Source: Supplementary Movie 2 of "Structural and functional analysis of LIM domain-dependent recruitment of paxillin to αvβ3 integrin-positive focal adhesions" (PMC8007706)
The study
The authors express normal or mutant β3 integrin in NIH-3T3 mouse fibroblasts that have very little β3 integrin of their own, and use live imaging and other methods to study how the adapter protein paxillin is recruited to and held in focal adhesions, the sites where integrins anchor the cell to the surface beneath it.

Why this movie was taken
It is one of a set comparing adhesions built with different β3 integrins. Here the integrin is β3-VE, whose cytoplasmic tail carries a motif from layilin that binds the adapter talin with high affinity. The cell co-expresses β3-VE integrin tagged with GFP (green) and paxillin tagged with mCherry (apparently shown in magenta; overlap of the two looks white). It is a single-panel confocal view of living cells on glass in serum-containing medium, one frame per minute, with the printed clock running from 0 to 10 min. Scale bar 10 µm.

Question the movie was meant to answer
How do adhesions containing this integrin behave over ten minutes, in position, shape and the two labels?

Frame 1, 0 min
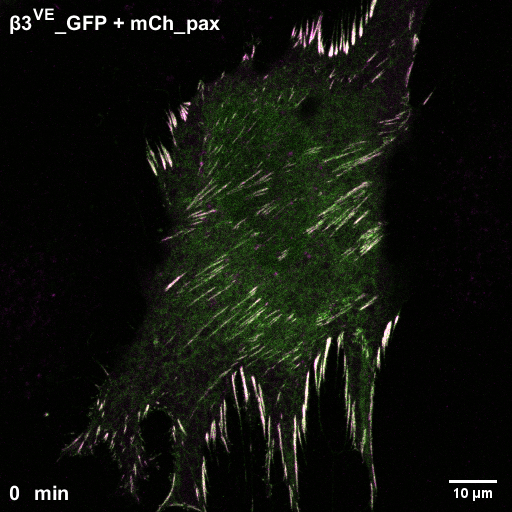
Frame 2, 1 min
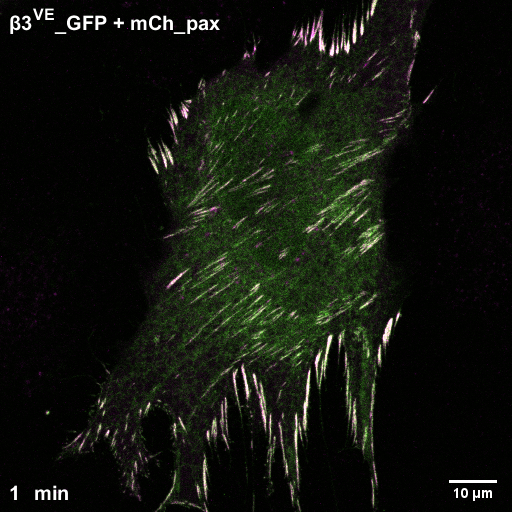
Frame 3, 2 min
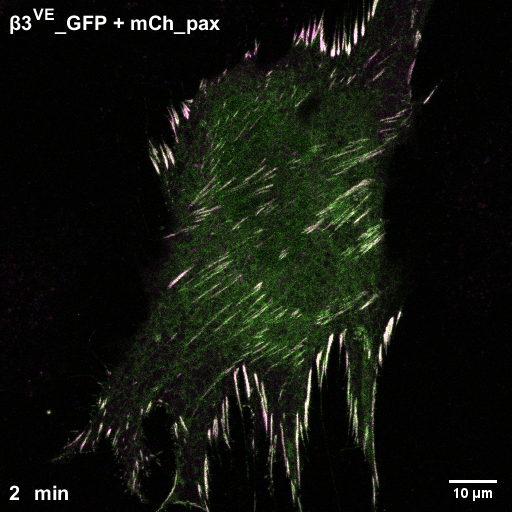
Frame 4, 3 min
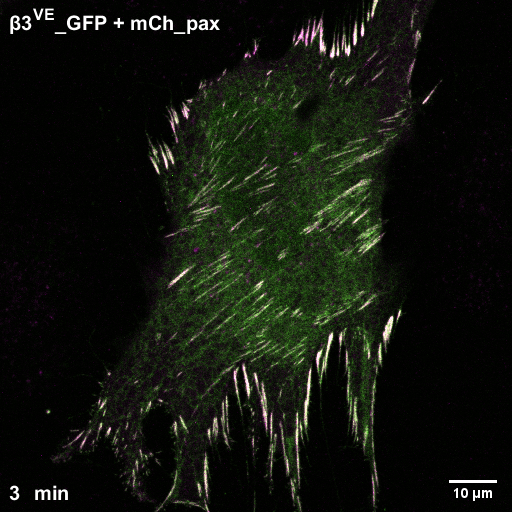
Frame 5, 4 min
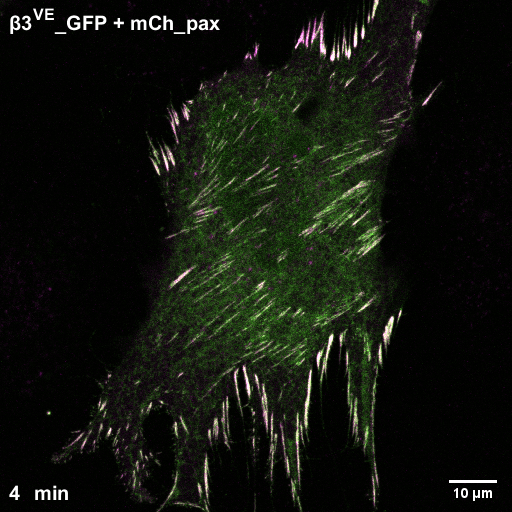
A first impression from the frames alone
Two modes of adhesion remodelling in one cell: growth at the inner end versus sliding of whole plaques. The ventral adhesions extend about 4 µm toward the cell interior while the outer end of the isolated left adhesion moves much less. The upper marginal anchors instead move inward at both ends, by about 1.4-2.6 µm, and the lower anchors hardly move. Sliding of peripheral adhesions at retracting edges is known, and so is growth along actin flow. Sustained one-ended growth of integrin plaques expected to hold talin tightly is less expected. Tight talin binding might make the front end a persistent template onto which new integrin is added as actin flows inward, while the old end is not released. That mechanism is inference, because actin and talin are unlabelled.

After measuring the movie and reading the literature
Adhesions lengthen inward as their contents drift
In one mouse fibroblast, a few of the patches that anchor the cell to the glass lengthen toward the cell centre while others shift as a whole, and in at least two of the four lengthening ones examined closely the integrin pattern inside also drifts inward instead of staying put while the tip grows.

The first reader saw some adhesions lengthen inward and others slide in one fibroblast with a talin-tight β3 integrin, and proposed that tight talin binding makes the inner tip a template for new integrin. What could not be tested comes first: actin and talin are unlabelled, no molecules were marked, and there is one VE cell.

The inward lengthening is real but not a regional rule. Of 49 tracked adhesions, eight advanced mainly at the inner end, split equally between margin and interior; eleven did the reverse; the median length change was near zero. After drift correction, four of six hand-chosen plaques advanced more at the inner end. The isolated left one moved 3.9 µm inside and 1.9 µm outside; a short right-hand one 2.8 against 0.6 µm; a neighbour in the same group slid whole. Left and right plaques moved in opposite image directions, excluding drift, and brightness was stable. Upper anchors slid at both ends; lower anchors kept their inner ends nearly still while outer ends retracted.

If new integrin joined only the tip, the pattern in the older plaque should stay still. In two of the four lengthening plaques it did not, in both colours and with any one frame left out. The short plaque's pattern drifted inward at 2.0-2.5 µm per ten minutes; the long plaque's at 1.5-2.0 in its outer half and 4.0-4.5 in its inner half. Synthetic static plaques gave zero, uniformly drifting ones gave no gradient, and stretching ones gave a gradient. The other two are less clear: the edge plaque's colours disagree in its inner half, and the left plaque's inner half is undetermined while its GFP signal rose about 80%. Template-like recruitment therefore remains possible there.

My reading, an inference, is inward flow coupled to actin, with outer ends held to differing degrees and some recruitment. The paper reports nearly matched actin and integrin flow for this integrin. A moving pattern is not proof of moving molecules; photoactivation would decide.

One-ended advance also occurs in all three other movies; 8 of 49 here against 2 of 28 in wild type is not a detectable difference, so talin affinity is not implicated.

The source paper plots mean flow for this movie, about 0.2 µm/min, and mean adhesion length; I found no end-by-end or within-plaque analysis. Elsewhere, elongation along actin bundles and growth versus sliding as regimes of one process are described. What is left is a modest new case: a speed gradient inside one mature plaque.

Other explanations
1. Template growth as proposed (old plaque fixed, new integrin only at the inner end): about 20% as the main cause, more plausible for the left plaque and R4 than for R1 and R3. For: left GFP gain; near-static R4 inner half in mCherry. Against: interior drift in R1 and R3; the left outer end retreats nearly 2 µm.
2. Fusion or alignment of neighbouring thin streaks: about 10%. For: R1, R4 and R5 are close-packed bundles; segmentation can merge streaks in the survey. Against: R3 and the left plaque show no obvious merging partner by eye.
3. Focus, drift or bleaching: under 5%. Against: opposite image directions, stable frame means, agreement of colours in the left plaque and R3.
4. VE-specific effect of tight talin binding: not supported (8 of 49 vs 2 of 28 in WT, p = 0.31), not excluded with one cell each.

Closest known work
Nearest: PMC12642665 (opened; preprint): model plus experiment in which strong substrate binding anchors the distal end while the adhesion grows centripetally at its proximal end, weak binding gives treadmilling or sliding, and mature adhesions backslide. Same: growth and sliding as regimes of one flow-driven process. Left as new here: mature central β3-VE plaques, and in one plaque a measured inward speed gradient of the integrin and paxillin pattern.
PMC3726642 (opened): paxillin adhesions in U2OS elongate along an actin-bundle template, rate peaked near 0.15 µm/min, about half the actin flow. Same: the R3 and left end speeds differ by about 0.2 µm/min, the same order. Differs: cell, label, substrate.
PMC8610420 (opened): stationary and sliding adhesions on the same stress fibres in fly follicle cells. Same: two behaviours in one cell. Differs: new adhesions are added, rather than one plaque lengthening.
PMC11217342 (abstract only): centripetal sliding before disassembly.
PMC8007706 (source, opened): mean flow only.

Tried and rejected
Whole-frame cross-correlation as drift reference: follows the cell, replaced by the outside spot; the first spot search hit the clock text, redone. Windowed interior velocity that included plaque ends: superseded by interior-only versions with synthetic controls. R1 end fits above threshold 0.4 and lower anchor 'Lo b' jumped between neighbours and are not relied on. Movie 4 frame 3 of the spot track failed and was interpolated. R2 outer half is unstable in GFP (0.5, leave-one-out 0.5-3.5; mCherry 4.0). Regional split into ventral growth and marginal sliding: rejected. VE specificity: not supported. A speed gradient as a general feature: rejected, clear in 1 of 4.

